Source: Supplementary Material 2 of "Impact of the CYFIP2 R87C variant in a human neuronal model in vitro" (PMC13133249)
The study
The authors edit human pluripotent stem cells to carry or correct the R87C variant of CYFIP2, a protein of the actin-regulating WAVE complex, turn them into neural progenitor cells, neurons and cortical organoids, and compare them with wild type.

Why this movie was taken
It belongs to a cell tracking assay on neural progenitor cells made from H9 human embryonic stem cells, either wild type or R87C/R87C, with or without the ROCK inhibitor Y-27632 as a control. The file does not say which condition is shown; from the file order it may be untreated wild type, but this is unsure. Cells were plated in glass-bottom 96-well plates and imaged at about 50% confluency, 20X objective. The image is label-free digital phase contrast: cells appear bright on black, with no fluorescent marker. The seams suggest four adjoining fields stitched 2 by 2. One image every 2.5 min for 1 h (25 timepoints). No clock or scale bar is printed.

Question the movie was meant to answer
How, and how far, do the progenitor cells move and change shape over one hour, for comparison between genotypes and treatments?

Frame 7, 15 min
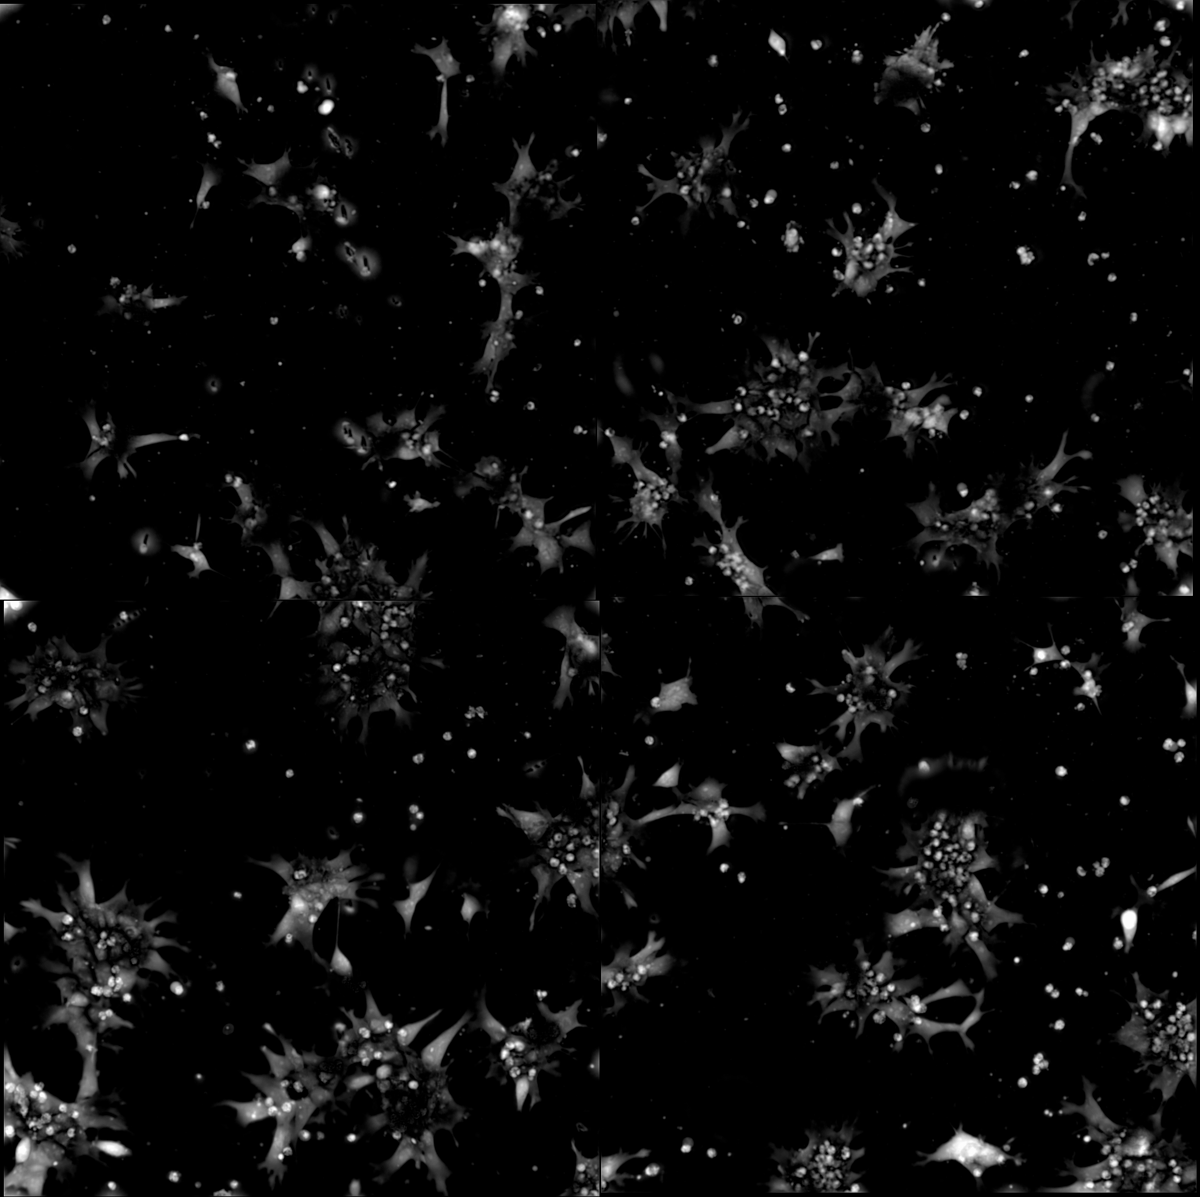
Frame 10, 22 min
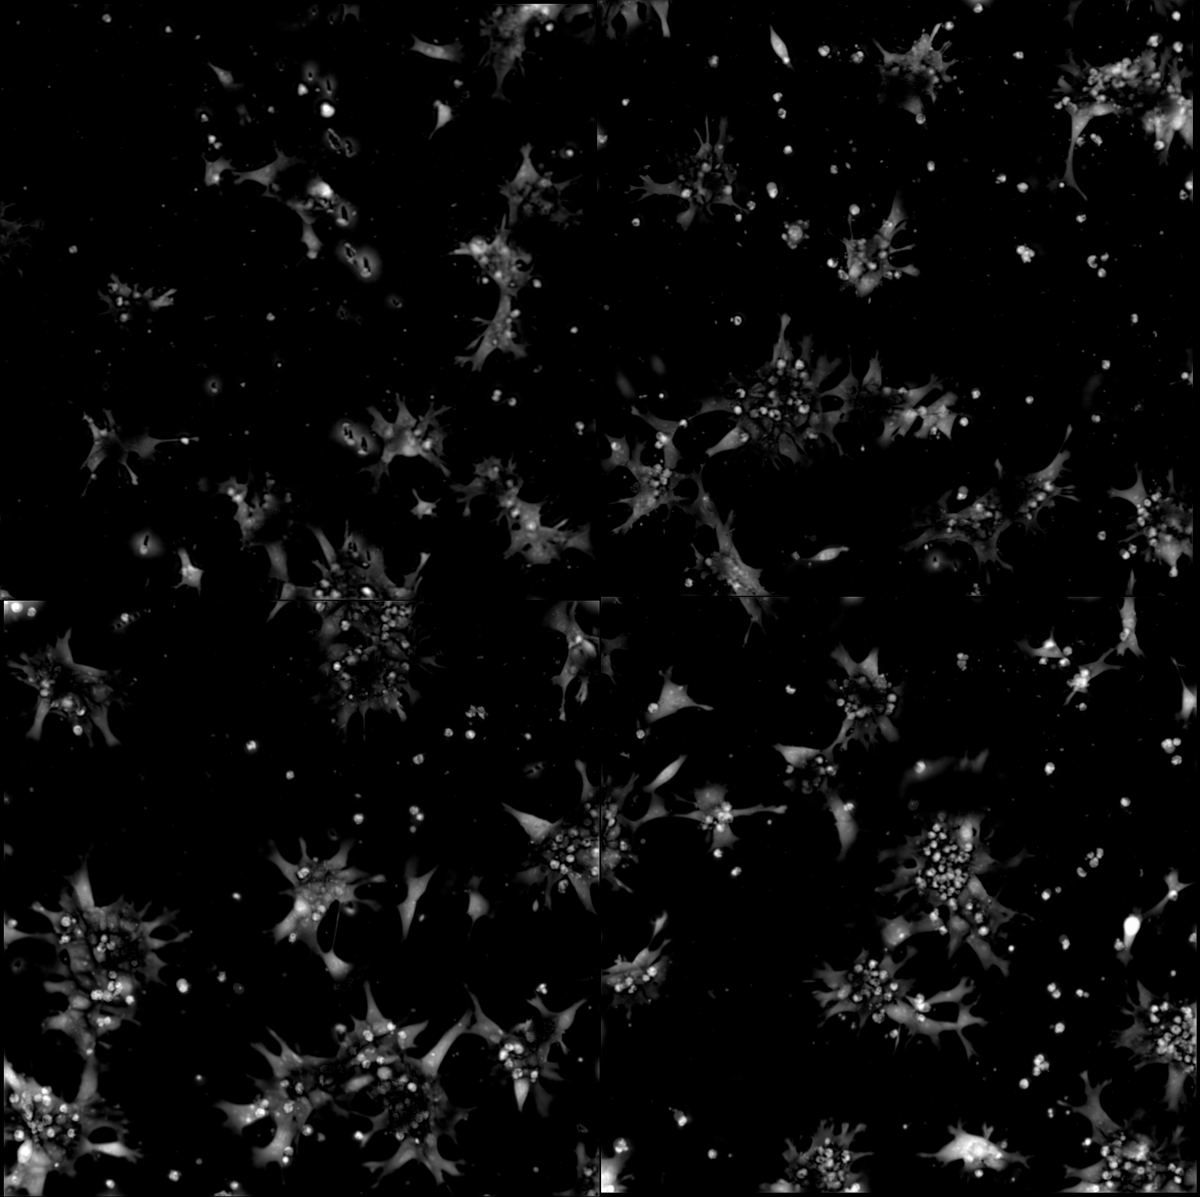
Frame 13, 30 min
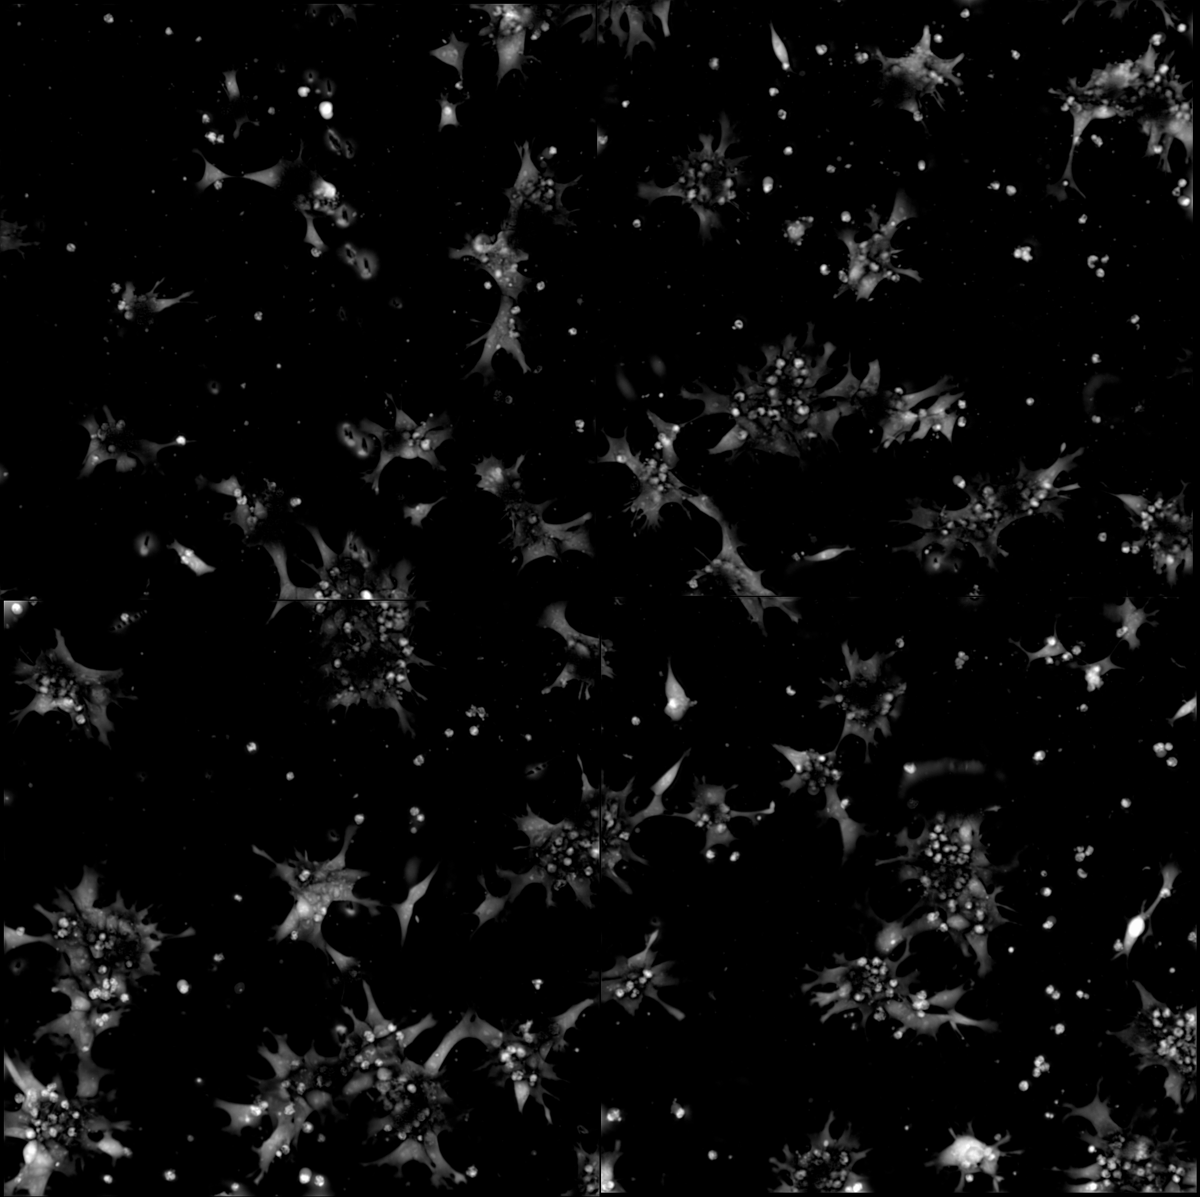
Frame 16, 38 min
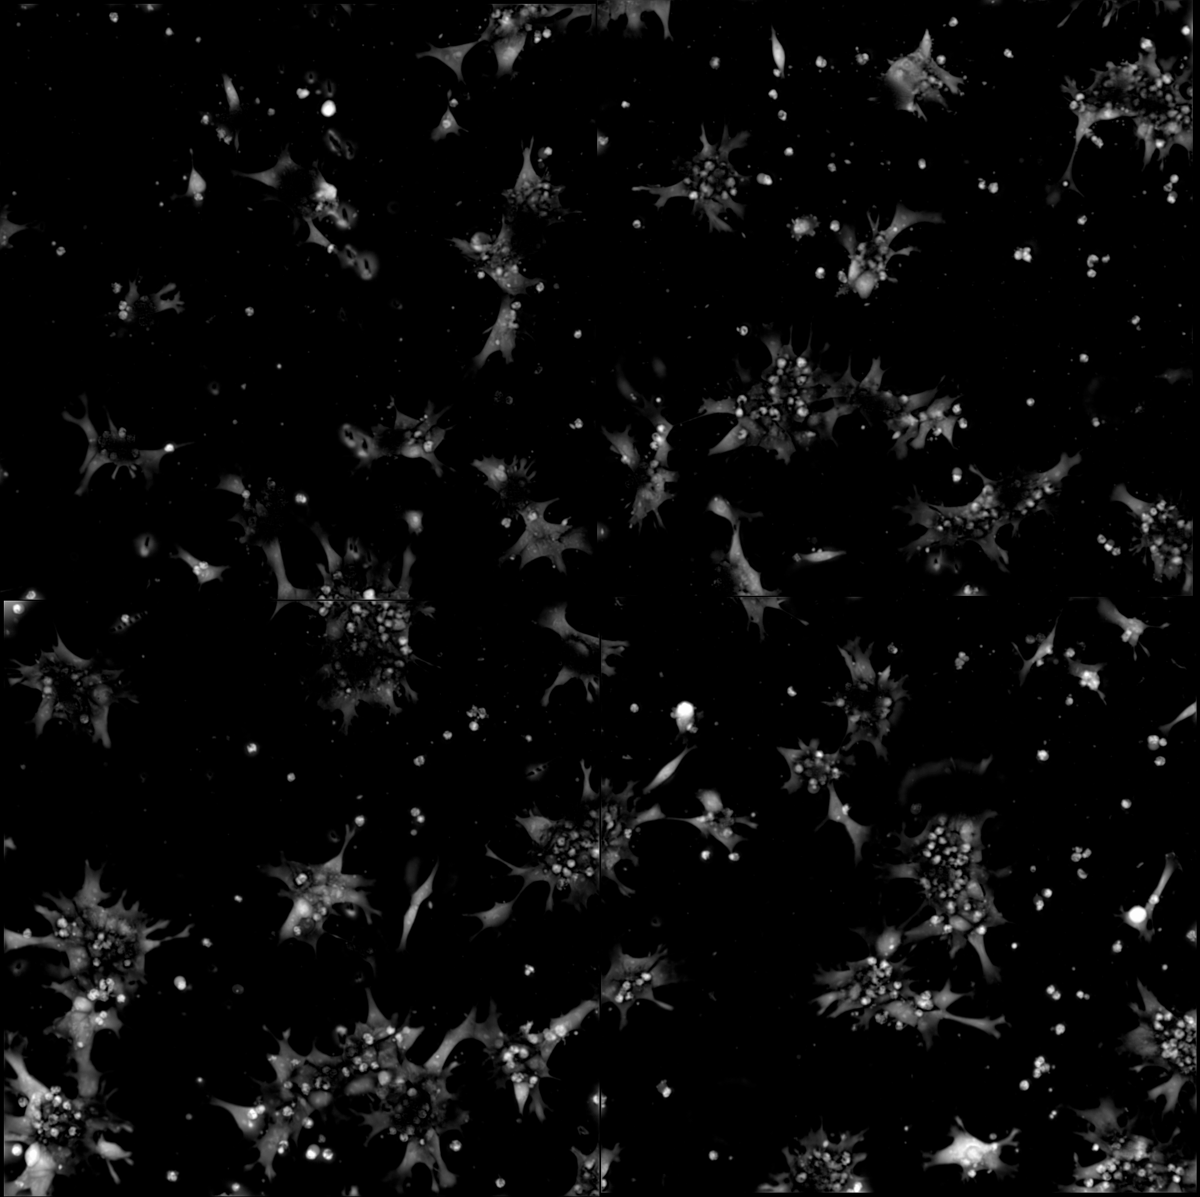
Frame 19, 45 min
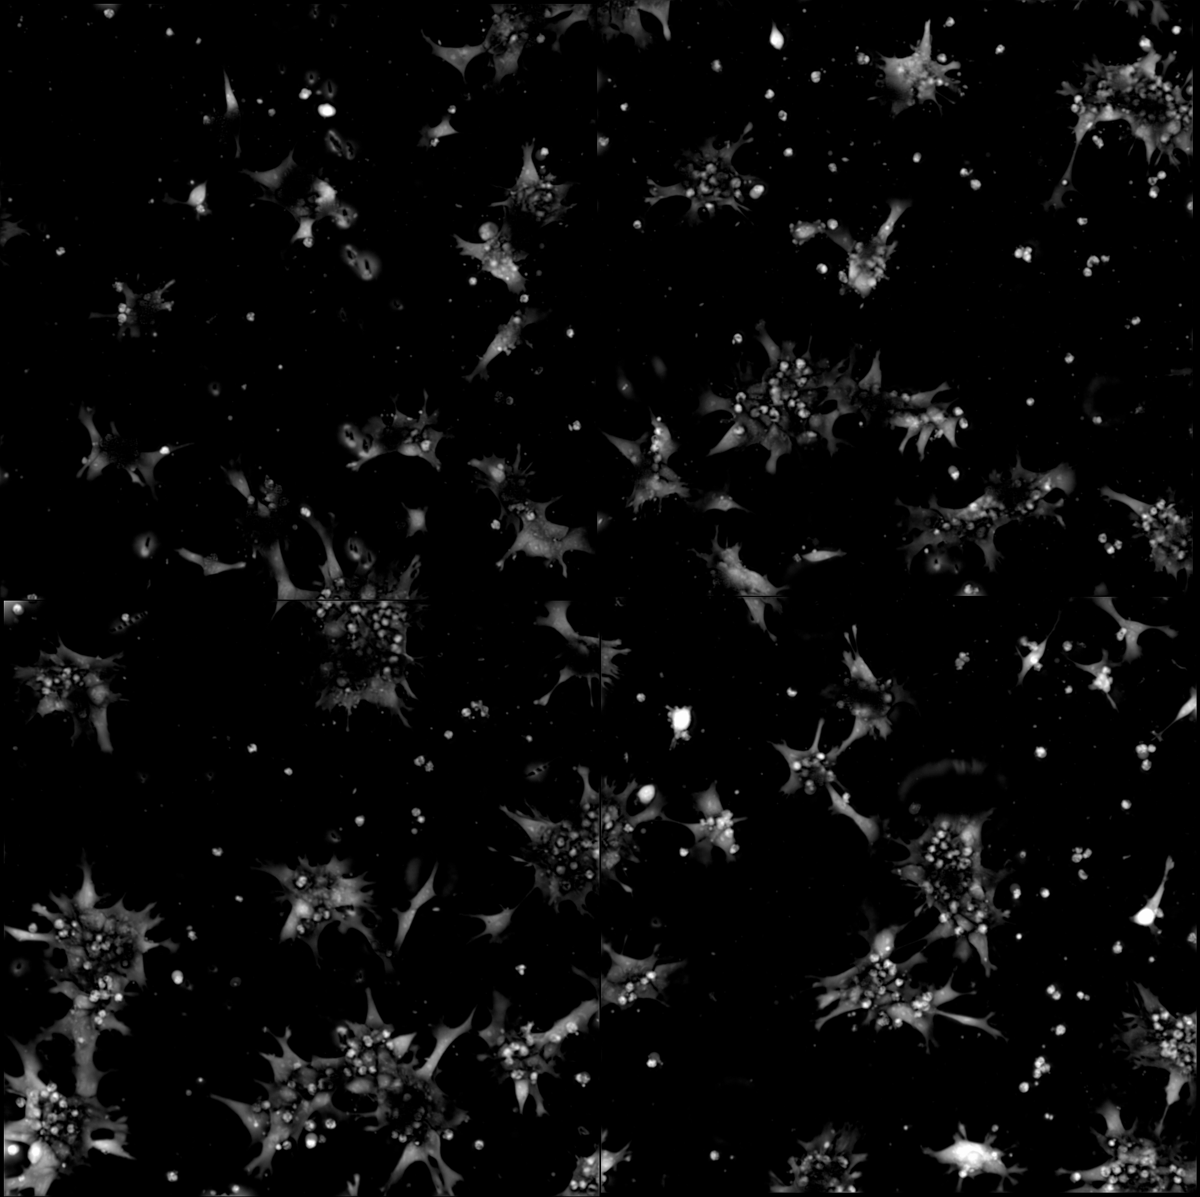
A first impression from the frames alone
A wedge-shaped rim cell appears to be handed from one island to another. Seen: a bright wedge lies on the lower rim of the upper island at 0-20 min. From about 22 to 38 min a compact body at that place is linked by an arm to the upper island while touching the lower one. By 40-42 min it sits on top of the lower island, and by 50 min it forms that island's free upward-pointing apex. With the flat cell that changed groups between 40 and 50 min, this would be a second membership exchange in an hour in which most islands barely move. Inference: islands may be leaky collectives that trade rim cells through a two-sided tug-of-war, so tracking island centres would miss real cell mixing. Cell identity is uncertain because the islands are crowded.

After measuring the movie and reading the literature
A rim cell crosses between neighbouring cell islands
In a one-hour film of human neural progenitor cells, one cell on the edge of an island moves about 50 micrometres across a gap, is joined to two islands for about ten minutes, loses its link to the first and ends up as the pointed edge of the second.

A progenitor on the edge of one island changes island within the hour. This is one event in this movie, seen without a nuclear label, and the force behind it was not measured. The first reader saw the event correctly. A bright body on the lower-left rim of the large island moves away by short steps and finishes as the upward apex of the island below. Its track has no break and its largest step is 5.7 pixels. The islands hardly move and the stage is steady to half a pixel. At 51 pixels its displacement is above the 95th percentile of long tracks; taking about 1.1 µm per pixel, assumed from a 20X two-field width, that is about 50 µm.

The order of events is the useful part. The link to the old island is strong until about 32 min, then fails. The link to the new one appears at 22 min and dominates from 37 min. A hair-like fibre is still visible by eye to about 55 min.

What moved it is open. Here much of the travel came before firm contact with the new island, as expected of a crawling cell. But a second clear case, in Supplementary Material 1, speaks more for tension: the body jumped 17.5 pixels leftwards when its right-hand link failed, then 8.6 and 9.8 pixels rightwards as the left-hand link failed. With the smaller jump here, both bodies behaved as if stretched. A crawling cell with a stuck rear would do the same, so a tug-of-war is a live rival and not a result.

How common it is cannot be said. Two clear handovers were found in four movies, one of them missed by the screen that recovered the first. In the movies assigned to R87C the islands are merged and the screen means little. A neighbouring bridge in this movie formed and broke without a handover, and the reader's second exchange was not verified. No genotype, drug or N-cadherin claim can be made.

The paper plots only mean motion. Its software divides islands into many cell-like objects, so the fear that it tracked island centres is unfounded. Movement of cells in and out of neural clusters is reported in mouse enteric networks, and human stem cells are known to join colonies. This is a well-resolved example of a known kind. A nuclear label would settle identity, and sparse two-colour mixing would give a rate.

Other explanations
1) Two-sided tug-of-war decides the outcome: about 30%. For: in this movie a 5 px jump towards the new island and brightening (101 to 141) at 42.5-45 min, as the arm gave way. In Material 1 a 17.5 px jump to the left at frame 7, exactly when linkage to the right went from 10 to 0, and jumps of 8.6 and 9.8 px to the right at frames 12-13, as the left linkage reached 0. So 2 of 2 handed-over bodies moved abruptly away from a failing link, which shows they were under tension. Against: most travel here came before firm contact; islands show no recoil beyond centroid scatter; tension at release is also expected of any crawling cell with a stuck rear.
2) The wedge stayed and another cell grew up from below (the reader's refutation): about 5%. The continuous peak opposes it.
3) Drift, stage or threshold artefact: below 2%.
4) Division: about 3%; no rounding or cleavage seen. Whether the arm that falls back is this cell's tail or a neighbour is unresolved.
5) 'Leaky collectives' as a general property: not established by 2 clear events in 4 movies.

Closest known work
PMC10557225 (opened by passages): nearest. Time-lapse of mouse enteric neural networks with glia-like cells 'moving in and out of the ganglia' and ganglia migrating and fusing. Same: neural-lineage clusters with mobile members. Differs: mouse enteric glia, images every 5 min for 48 h; the passages read describe no single cell followed from one cluster to another through double attachment. What is left as new is only that sequence, frame by frame, in human neural progenitors (2 events).
PMC4585647 (opened by passages): human ES cells extend appendages, migrate and join colonies ('Type 2'). Differs: pluripotent cells; not followed out of one colony into another in the passages read.
PMC10483614 (opened by passages): cancer clusters coalesce through protrusions in 3D. Differs: whole clusters merge.
PMC3367915 (abstract only): neural stem cells adhere irreversibly after about 5 s within 4-6 µm, which makes capture on contact ordinary; both events here show links that do break.
PMC4552721 (abstract only): contact inhibition of locomotion in neural crest; a lead for the sheet facing away, untested.

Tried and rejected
- First screen missed the target because cores fused neighbouring islands; not used as a negative. A slower version printed nothing. The rebuilt screen finds the target at both thresholds; a second hit here, at one threshold only, moved 13 px and was not counted.
- The rebuilt screen missed the Material 1 case, which the first had flagged at two thresholds. So it has at least one false negative and its zeros in Materials 1, 3 and 4 are not evidence of absence.
- Relaxed screen: several flags in the other movies were inspected and were floating round bodies, fixed bridges or merged webs. Not all flags were inspected.
- The reader's 'flat cell that changed groups at 40-50 min' had no position. A bridging cell near (450,1060) touches two groups and then stays with one, a case of contact without handover. Another near (850,810) joins a small island and by 55-60 min also touches the large one. Neither is a verified exchange in that window.
- Caution about 'island-centre tracking': dropped after seeing the analysis layout.
- Matching the movie to Fig. 2F by eye was not conclusive.

